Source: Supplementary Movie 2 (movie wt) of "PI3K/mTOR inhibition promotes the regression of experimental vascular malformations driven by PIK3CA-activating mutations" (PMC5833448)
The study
The authors express normal or activating mutant forms of PIK3CA, the gene for the p110α catalytic subunit of PI3K, in endothelial cells in mice and in culture, and test drugs that block the PI3K/mTOR pathway.

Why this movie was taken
It is one of four matching movies (empty vector, wild-type PIK3CA, E545K mutant, H1047R mutant). Here primary human umbilical vein endothelial cells (HUVEC), transduced with a retrovirus carrying wild-type PIK3CA, serve as a control for the mutants. Both panels show cells stimulated with VEGF-A: left without drug, right with BEZ235, a dual PI3K/mTOR inhibitor. The drug dose for the movie is not stated. The images are greyscale transmitted light, apparently phase contrast, with no fluorescent marker; uneven background brightness comes from illumination. The printed clock runs from 0 to 59.75 h over 240 frames, about 15 min apart. Scale bar 200 µm in each panel.

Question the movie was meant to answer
How do the number, size, shape and survival of these cells compare over time with and without BEZ235?

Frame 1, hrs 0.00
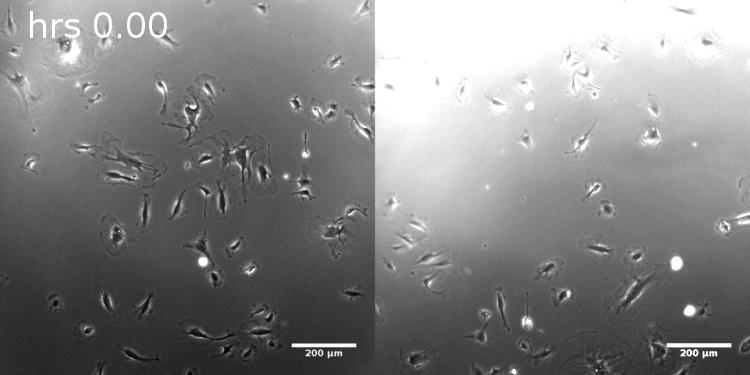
These are human umbilical vein endothelial cells, which in a vessel form a flat, contact-inhibited sheet but here sit sparsely enough to migrate and divide. VEGF-A activates VEGFR2, which recruits PI3K. Its p110α subunit makes PIP3 at the plasma membrane, and from other work PIP3 supports Rac-driven lamellipodia and activates Akt, promoting survival and, through mTORC1, protein synthesis and growth. The extra p110α in these cells is wild-type, so it should still be held in check by its p85 partner and depend largely on upstream signals. BEZ235 occupies the ATP sites of PI3K and mTOR, so the comparison asks how much of the cells' proliferation, size, shape and survival needs this pathway.

At the start, both populations are subconfluent and attached, with no continuous monolayer. Many cells are spindle-shaped or polarised, with thin lamellae and long trailing processes that suggest migration; a few are very broadly spread, so size already varies before any visible drug effect. The untreated field holds somewhat more cells, so later counts should be judged against each starting number. A few rounded, phase-bright cells in both fields could be mitotic, dying or poorly attached; one frame cannot tell.

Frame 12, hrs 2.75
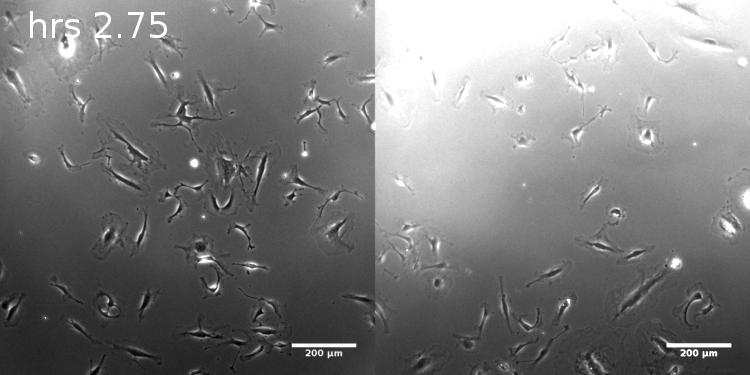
Both populations are cycling: endothelial cells round up for mitosis, split and spread again. In the untreated group at least four do this in under three hours. Beside the broadly spread central cells, one rounds by 1.75 h, becomes a doublet by 2.25 h and is now two crescent-shaped daughters facing each other. This resolves some of the earlier ambiguity: the bright cell below them at the start was mitotic, whereas a stalked one has stayed rounded throughout and is probably dying or poorly attached.

Cells given BEZ235 also divide: in the upper field, a cell that is a sphere at 2.25 h is two dark bodies side by side by 2.75 h. PI3K/mTOR activity is known to matter most for growth and for passage through early G1 (PMC10388040), so this cell was probably already in G2 or M, and early divisions cannot show drug resistance. Rounding is not always mitotic here either. The bright sphere near the lower edge simply respreads by 1.00 h, beside a small neighbour that was there from the start.

Cells in both groups also lengthen and move, so protrusion persists under the inhibitor. The untreated cells look more branched, but no clear difference in survival or size has appeared.

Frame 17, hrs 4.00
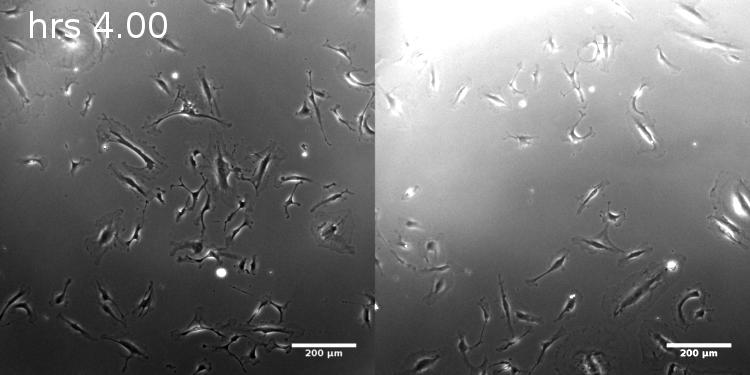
The untreated cells keep dividing, and one mitosis can now be timed. A spindle-shaped cell right of the overlapping lower-central group becomes a phase-bright sphere by 3.00 h, splits by 3.50 h and is two flattening daughters at 4.00 h. A rounded cell beside the broad central cells also divides around 3.50 h. Below that lower-central group, a crescent-shaped cell has just rounded, probably entering mitosis. Rounding reflects loosened adhesions and a contractile cortex; respreading rebuilds contacts with the substrate.

The earlier facing crescent daughters have separated and lengthened, so motility returns within about an hour.

Under BEZ235, a ring of two crescents in the upper field opens into separate cells, apparently daughters completing cytokinesis and spreading. Cells also still extend and change shape. This fits cells already committed to division, with motility not strictly dependent on PI3K/mTOR over these hours. One sphere at the end of a long cell stays round without splitting, so it is probably not mitotic. There is still no clear difference in size or survival.

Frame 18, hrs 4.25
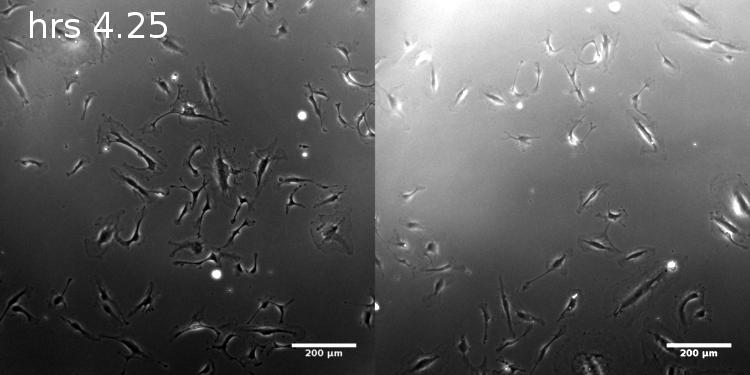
Cells in both groups are still entering mitosis. Without drug, a cell beside the long spindle cell in the upper right of the field has become a phase-bright sphere within one 15-minute interval. That speed fits mitotic rounding, when adhesions loosen and the cortex contracts, though division must confirm it. The sphere below the lower-central group remains round and undivided, while the daughters just to its right have moved further apart and are curving as they spread.

Under BEZ235, a spindle-shaped cell at the upper edge has also apparently rounded into a bright sphere. If it divides, a cell will have entered mitosis after more than four hours of recording, as expected if it had already passed G1/S.

Treated cells also keep remodelling: near the left edge, a compact, bright cell flattens and sends out a thin process, and a short cell in the upper field lengthens into a spindle. Both show that cytoskeletal extension and adhesion continue under the drug. Size and survival still do not clearly differ.

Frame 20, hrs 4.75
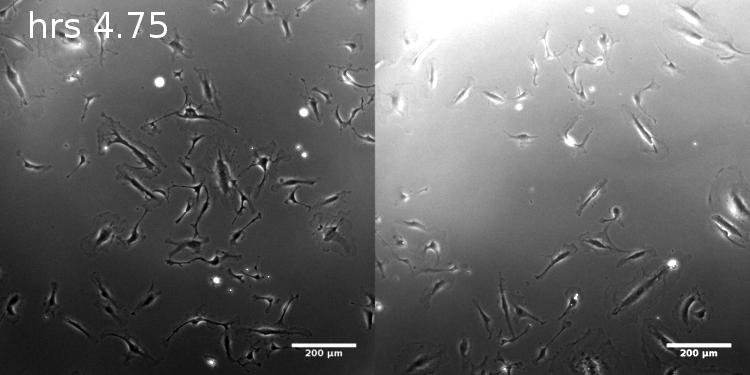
The untreated cells show both ends of mitosis. Above the cell with long branching processes, a flattened neighbour gains bright retracting edges by 4.50 h and is a sphere at 4.75 h, so most of its rounding takes about 15 minutes. This probably reflects adhesion loosening and cortical tightening, but division must confirm it. A cell near the lower edge also becomes compact and bright. In the centre, a crescent with two dense ends thins in the middle and resolves into two cells by 4.75 h. It was probably a late daughter pair still joined by a bridge, with crawling helping to pull them apart. The sphere below the lower-central group looks smaller but has not clearly divided.

Under BEZ235, the facing crescents in the upper field lose their ring-like arrangement as those cells reshape, so motility continues. The sphere at the upper edge is still undivided, so its mitotic reading remains unconfirmed. Two early rounding events cannot establish a difference in proliferation.

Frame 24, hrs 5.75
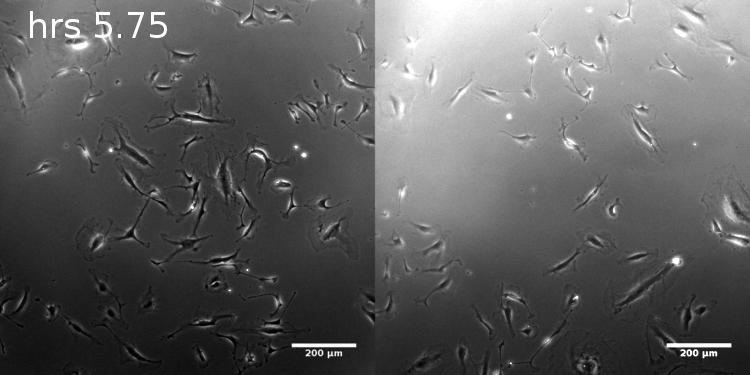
Several suspected mitoses are now confirmed in both groups. Without drug, the sphere above the cell with long branching processes stays round through 5.00 h, is a pair by 5.25 h and flattens into separate crescents by 5.75 h. The sphere beside the upper-right spindle cell, round since 4.25 h, begins to flatten at 5.00 h and has given way to slender neighbouring cells by 5.25 h, so it too probably divided. The sphere below the lower-central group, round since 4.00 h, flattens by 5.25 h around two dark bodies and at 5.75 h shows two facing arcs with a bright cleft between them, most likely new daughters. The sphere near the lower edge instead flattens as a single cell by 5.00 h, so its rounding was probably a reversible contraction. Right of the broad central cell, a spindle shortens into a bright-edged oval, probably starting another division.

Under BEZ235, the upper-edge sphere elongates at 5.00 h, splits by 5.25 h and respreads by 5.75 h. The drug therefore did not stop this cell entering mitosis around 4.25 h or completing division, consistent with prior passage through G1/S. The sphere at the end of the long cell remains undivided. Survival and size still do not clearly differ.

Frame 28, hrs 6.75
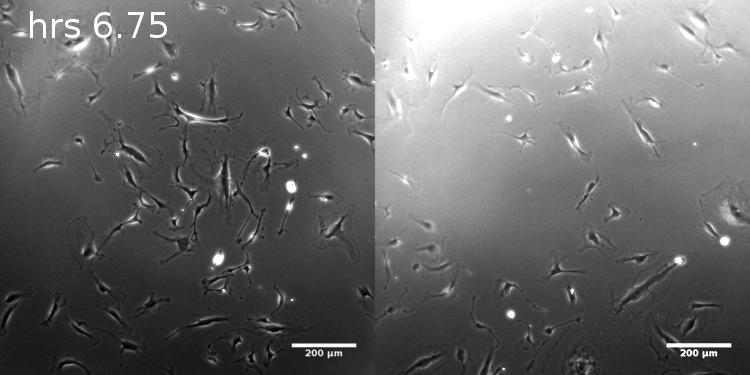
Cells are still entering mitosis in both groups. Without drug, the oval beside the broad central cell completes rounding by 6.00 h, supporting the earlier reading, but is still undivided at 6.75 h. The spindle cell of the lower-central group shortens from 6.25 h, then becomes a bright ovoid between 6.50 and 6.75 h, as expected if slow tail retraction precedes fast cortical tightening. Just below it, the facing arcs have become two crescent cells joined only at their tips and pulling apart, which confirms that the cell rounded at 4.00 h divided.

Under BEZ235, two spindles, one beside the very broad right-edge cell and one in the lower-left field, round into spheres in the last 15 minutes. If they divide, mitotic entry has continued nearly seven hours into recording, probably still from cells past G1/S.

Not all rounding is mitotic: a small untreated body near the tip of a lower-central cell's process condenses, brightens and is gone by 6.75 h. It could be a dying cell or a shed fragment. Untreated central cells also touch tip to tip in a loose chain, so crawling creates contacts, not necessarily stable junctions.

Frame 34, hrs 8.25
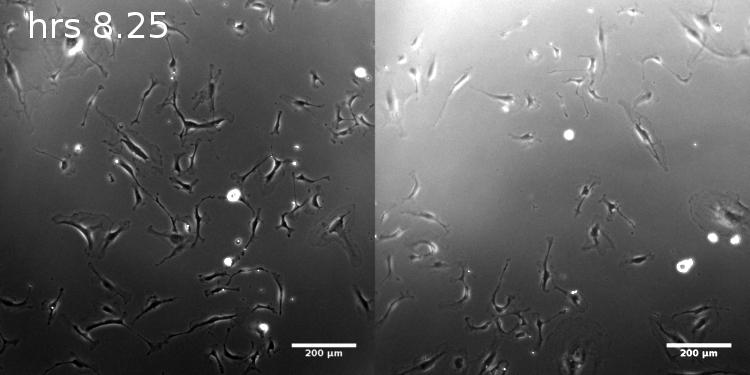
Mitosis continues in both groups, and its candidates now include large, well-spread cells. Without drug, the oval cell right of the broad central cell divides by 7.00 h and its two daughters flatten as crescents by 7.25 h. The broad central cell then pulls in its whole footprint between 7.25 and 7.50 h, becoming a large sphere that is still undivided at 8.25 h. This probably reflects adhesion disassembly and cortical contraction. The lower-central ovoid compacts by 7.00 h but has not divided, so its mitotic reading is weaker.

Under BEZ235, the lower-left sphere flattens by 7.75 h, probably after dividing. The sphere beside the very broad right-edge cell stays whole while a neighbouring spindle rounds separately, so these two spheres are not daughters. An upper-central spindle rounds by 8.00 h. By 8.25 h the long cell with the persistent sphere at its end has retracted into one irregular bright mass. If the new spheres divide, cells probably already in S or G2 are still reaching mitosis; detachment or death remains possible.

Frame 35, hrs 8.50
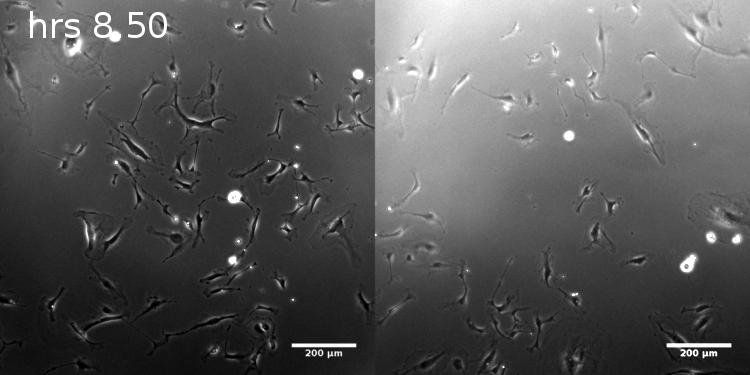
Mitosis finishes in one untreated cell while others remain rounded. Near the lower edge, a bright sphere has been replaced by two dark bodies side by side within a thin, spread margin, so chromosome separation, cleavage and the start of re-adhesion apparently fit within about 15 minutes. The large sphere from the broad central cell stays whole after about an hour, its fine processes still reaching toward neighbours, probably preserving attachment for respreading.

The chain contacts prove transient, supporting the view that they were not stable junctions. A central spindle shortens away from the cell below, leaving a bright tip, and the arched cells to the lower right pull apart into a straight spindle and a compact cell. Such quick shortening suggests adhesion release under actomyosin tension.

Under BEZ235, the lower-left pair flattens further, supporting division there. The upper-central and two right-edge spheres remain undivided; the irregular mass becomes more bilobed, without resolving death from division.

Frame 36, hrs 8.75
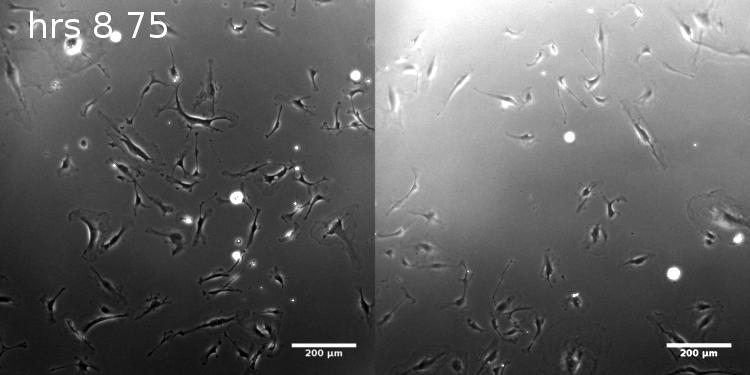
Under BEZ235, one rounded cell beside the very broad right-edge cell has completed chromosome separation and begun re-adhering: its bright sphere has given way to two compact dark bodies within low, spread margins. This strongly supports its mitotic reading and shows that division still finishes after more than eight hours of recording, as expected if the cell had already passed G1/S. Its rounded neighbour has not visibly divided, nor has the upper-central sphere.

The irregular bilobed mass has become one smooth sphere about 50 µm away, so its two lobes were not separating daughters. Release of its remaining attachments probably let cortical tension round it and shift it; late mitotic rounding or detachment before death both remain possible.

Treated cells also keep remodelling: in the central group, a forked cell extends a curved arm while a neighbour's slender process shortens. Without drug, the large sphere from the broad central cell remains undivided after about 1.25 hours, longer than the mitoses timed earlier.

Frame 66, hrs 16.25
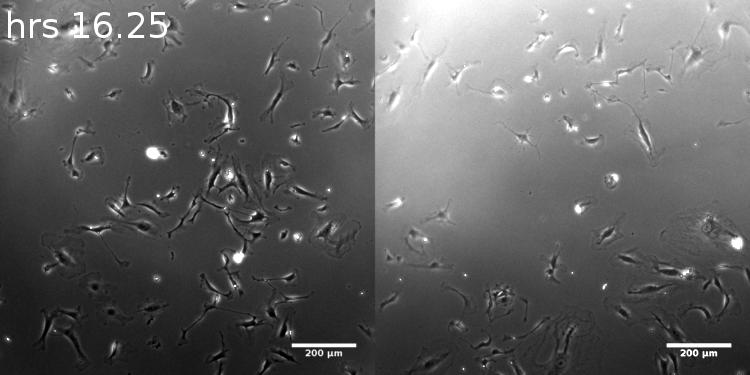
Cells in both groups complete more divisions, but persistently rounded cells now separate from mitotic ones. Without drug, the large sphere from the broad central cell has respread by 10.00 h, probably as daughters, within a group that crowds together and later loosens into elongated cells. The lower-central ovoid stays bright and rounded for over nine hours, so its mitotic reading was probably wrong; mitotic arrest or poor adhesion is likelier. Left of the central group, a long ruffled spindle rounds within one interval at 13.50 h and is still a large, undivided sphere at 16.25 h.

Under BEZ235, the upper-central sphere is a pair by 10.00 h. The large displaced sphere respreads from 9.00 h, contains two parallel cell bodies by 10.00 h and is two broad cells by about 11.25 h, so it most likely divided; only the granular ball beside them stays round. Two neighbours below then follow: one rounds by 12.50 h and is a pair by 13.50 h, the other rounds by 13.25 h and becomes facing crescents by 15.00 h. A lower-field cell rounds by 13.75 h and splits by 14.50 h. Such late mitoses need an early S-phase start or an incomplete G1/S block. The remaining right-edge sphere never divides, so that candidate was probably not a normal mitosis. Already broad treated cells keep or extend wide lamellae, showing that spreading continues without revealing cell mass. Survival does not clearly differ.

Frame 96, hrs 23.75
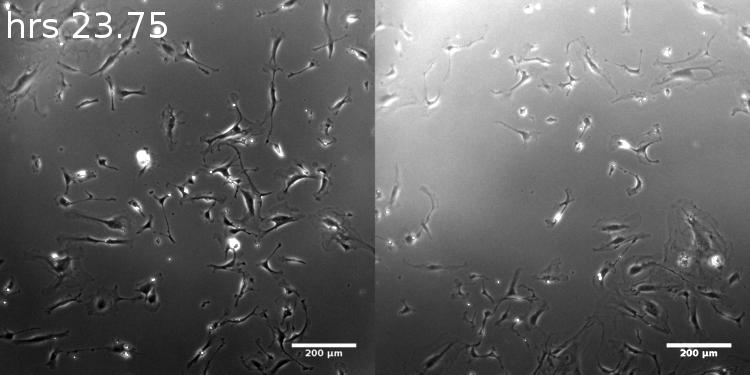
Cells in both groups stay motile and often respread after rounding, so survival has not visibly separated by nearly a day. Untreated cells still divide. Two cells, one near the lower-left corner and one left of the central group, are spheres at 18.50 h and pairs by 19.25 h; in the right field a smooth sphere at 22.25 h is a doublet by 23.00 h and flattened, arched cells afterwards. Central cells link tip to tip, notably at 22.50 h, and are apart again by 23.75 h, which still fits brief contacts made by crawling rather than a forming monolayer. The lower-central sphere turns lobed at 18.75 h and dims by 23.75 h without clear division, suggesting persistent cortical activity or slow degeneration.

Under BEZ235, two mid-field cells alternate between round and spread: one respreads by 16.50 h, rounds again at 17.00 h and is elongated by 18.00 h, when the other, a granular sphere at 17.75 h, has also flattened. This is reversible contraction, not mitosis. Two granular spheres beside the very broad right-edge cell persist without visible division and may be failing cells. That broad cell keeps a fan of lamella some 200 µm across: adhesion and spreading hold up, which does not measure growth in mass. No treated rounding resolves into a clear pair in this interval, as expected if fewer cells now pass G1/S, though one field cannot prove arrest.

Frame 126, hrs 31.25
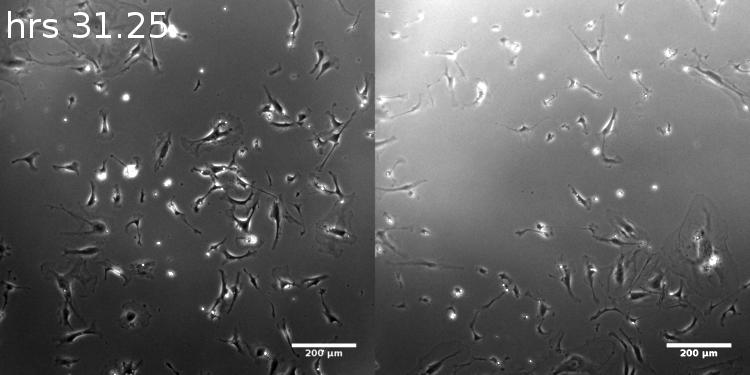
The BEZ235-treated population is drifting toward poorer condition: more members are now small, rounded or granular, and fewer remain as extended spindles, especially in the upper and middle field. The number of attached bodies has not clearly fallen, so this is not yet obvious loss. Below and to the left of centre, two granular spheres present by 28.75 h are still undivided at 31.25 h, longer than the mitoses timed earlier. Failing adhesion or early death is therefore likelier. BEZ235 raised apoptosis moderately in HUVEC in other work (PMC3348043), but phase contrast cannot show apoptosis. The two spheres on the very broad right-edge cell become an irregular granular mass, supporting their failing state, while that cell's wide lamella persists.

Untreated cells go on dividing: in the lower right a sphere at 27.75 h is most likely a pair by 28.75 h, and another near the lower edge probably splits by 30.25 h. Failure is not exclusive to the drug, however. Without it, a spindle left of the lower-central sphere turns granular by 30.00 h and then shrinks, and the large sphere left of the central group, round since 13.50 h, never respreads, so it is not in normal mitosis. Most untreated cells still extend and crawl; central cells align side by side around 26-29 h, then rearrange, again without forming a stable sheet.

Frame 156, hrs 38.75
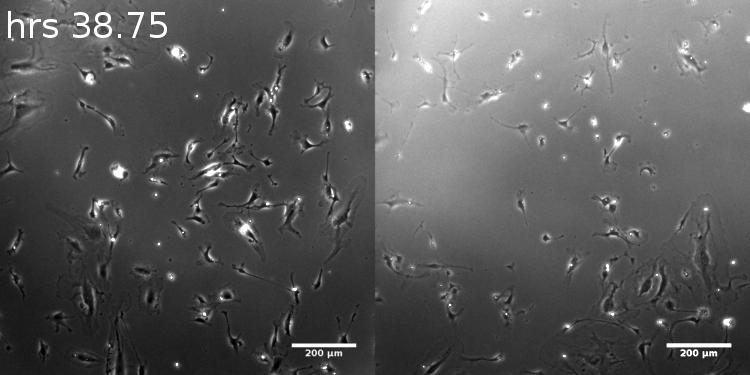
At least one cell completes mitosis more than a day and a half into BEZ235 recording. Left of the very broad right-edge cell, a well-spread cell rounds between 32.25 and 32.50 h, is one large sphere at 33.00 h, holds two dark bodies within a shared lamella at 33.50 h and has become two separate cells by 34.00 h. The G1/S block is therefore probably incomplete or slow to act in some cells. Rounding also proves reversible: a bright, compact cell in the upper left flattens by 33.75 h and is an extended spindle by 36.25 h, while the long upper-right spindle shortens after 36.25 h into a compact, irregular cell, through either tail release or early failure. The very broad right-edge cell is free of the granular mass and still spread, so that mass was probably separate, failing cells on top of it. Small, unspread cells still dominate the treated middle field, consistent with weak growth or survival.

Without drug, a lower-central cell rounds by 35.75 h and is a pair by about 36.50 h. Central cells bundle in parallel by 35 h, pile up at 37.5 h and begin to loosen by 38.75 h, again without forming a sheet. Broad, flat cells now also lie at the left and right margins, so extreme spreading is not specific to the drug. The large sphere left of the group remains rounded, supporting arrest or failure.

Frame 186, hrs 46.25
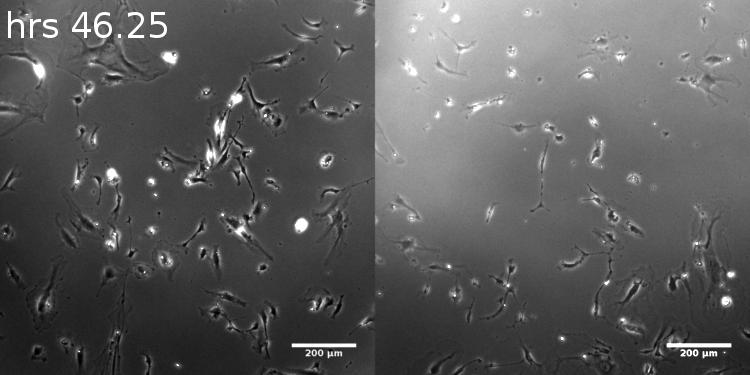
Untreated cells are still dividing after 40 hours. Near the upper right, a long curved cell rounds by 40.75 h, is two dark bodies by 41.75 h and two short, attached cells at 42.50 h. A second cell, near the lower edge, rounds by 43.00 h and splits by 43.75 h. By contrast, a right-field cell takes from about 42.50 to 46.25 h to become a smooth sphere, slower than earlier mitotic rounding, so its fate is open. An upper-left cell extends a lamella about 300 µm across, again showing that extreme spreading is not drug-specific, while the central cells pile into a narrow column rather than a sheet.

Under BEZ235, motility also persists: a short mid-field cell stretches into a thin, fork-tipped spindle some 200 µm long. The compact upper-right cell probably re-extends long processes by 43.75 h, favouring tail release over failure. However, a small curled cell right of centre rounds and turns granular without visible division, suggesting degeneration. No treated division is clear in this interval, so attachment and crawling look less inhibitor-sensitive than proliferation or survival.

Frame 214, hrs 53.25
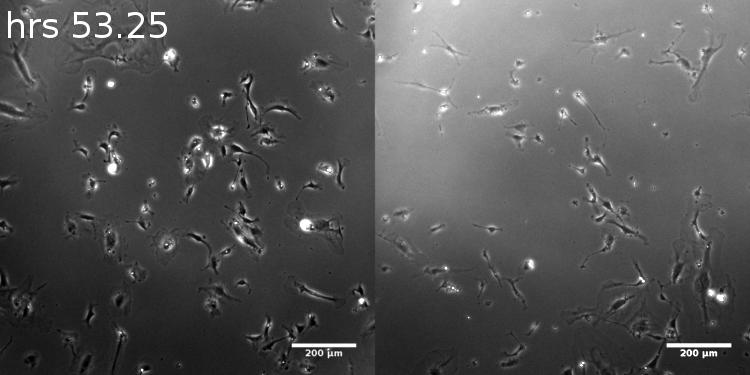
The untreated population is still turning over its contacts and still dividing. Beside the cell pair below the central column, a sphere present at 47.50 h has given way to short, attached cells by 48.50 h, most likely daughters. The column stays bundled until about 48.50 h, then disperses into compact cells and separate spindles, so contacts remain reversible despite prolonged crowding. The slowly rounded right-field cell becomes lopsided, then sits as a sphere against a spread neighbour from 49.75 h without visibly dividing; failing adhesion or arrest now looks likelier than normal mitosis. An upper-left spindle rounds by 51.00 h, flattens as a single cell within 15 minutes and is round again from 52.00 h, so its first rounding was a reversible contraction rather than a division.

Under BEZ235, the fork-tipped spindle retracts between 48.50 and 49.75 h, while mid-field cells crawl into a loose chain. Adhesion turnover and motility therefore persist. A mid-field sphere stays round from about 48.50 h, and the two spheres at the broad right-edge cell remain undivided. Without a clear treated division in this interval, reduced cycling is plausible but unproven.

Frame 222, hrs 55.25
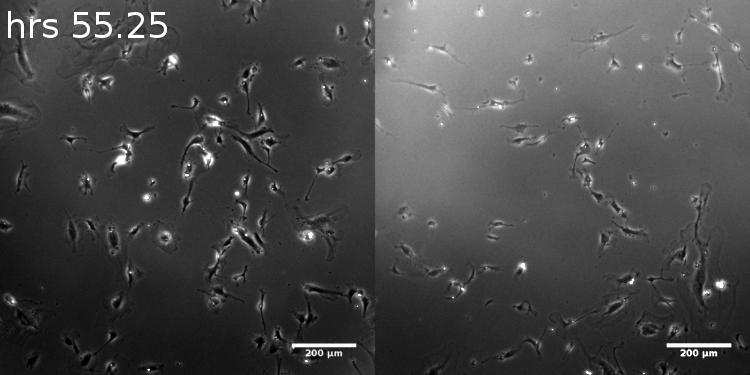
One untreated cell keeps switching between round and flat instead of dividing. In the upper left, the sphere present at 53.25 h flattens into a low, granular body by 54.00-54.50 h, is a smooth sphere again at 54.75-55.00 h and has flattened once more by 55.25 h. No daughters appear, so this is probably repeated cortical contraction on weak adhesions, or failed attempts at mitosis. A broad cell left of the lower-central group likewise becomes a sphere at 54.75 h and is flat again by 55.25 h. The sphere against the right-field spread cell loses its smooth brightness between 54.50 and 55.00 h without resolving into daughters. Flattening is possible, but collapse after prolonged rounding fits the earlier suspicion of arrest or failure. Centrally, a cell first shortens its curved tail, then becomes a long spindle touching its neighbours, so contact remains a product of crawling.

Under BEZ235, the cell with a long trailing process retracts it by about 54.00 h and reaches the top of the mid-field chain, where fine branches extend. Protrusion and tail release therefore still work after two days. The lower mid-field sphere remains undivided after almost seven hours, making normal mitosis unlikely.

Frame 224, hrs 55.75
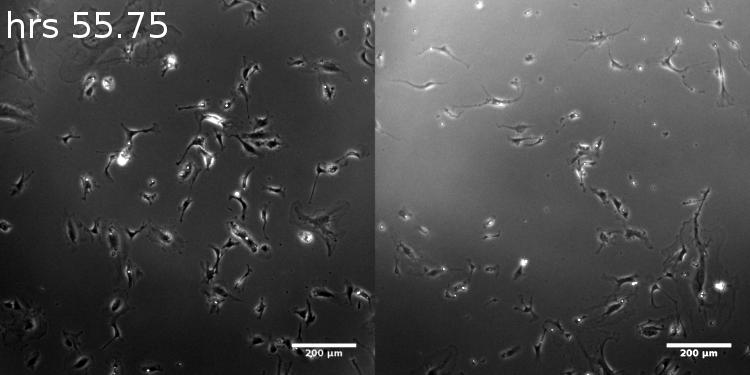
Untreated cells are still rounding and respreading within single 15-minute intervals. The upper-left cell repeats its cycle: flat at 55.25 h, compact with bright edges at 55.50 h and a sphere at 55.75 h, its third round phase since 53.25 h. A normal cell cycle cannot be that short, so reversible contraction or failing mitosis explains it better than repeated mitotic entry. Left of centre, a small sphere flattens by 55.50 h and branches by 55.75 h, without clear division. The long central spindle shortens from nearly 200 to about 100 µm, its thinning tail released probably under actomyosin tension, and then lies beside its neighbours. The right-field sphere stays compact and textured, making flattening less likely.

Under BEZ235, an upper-right cell extends a long process, while a short left-middle cell compacts and brightens, its fate open. Protrusion and contraction therefore persist, but no treated division is clear.

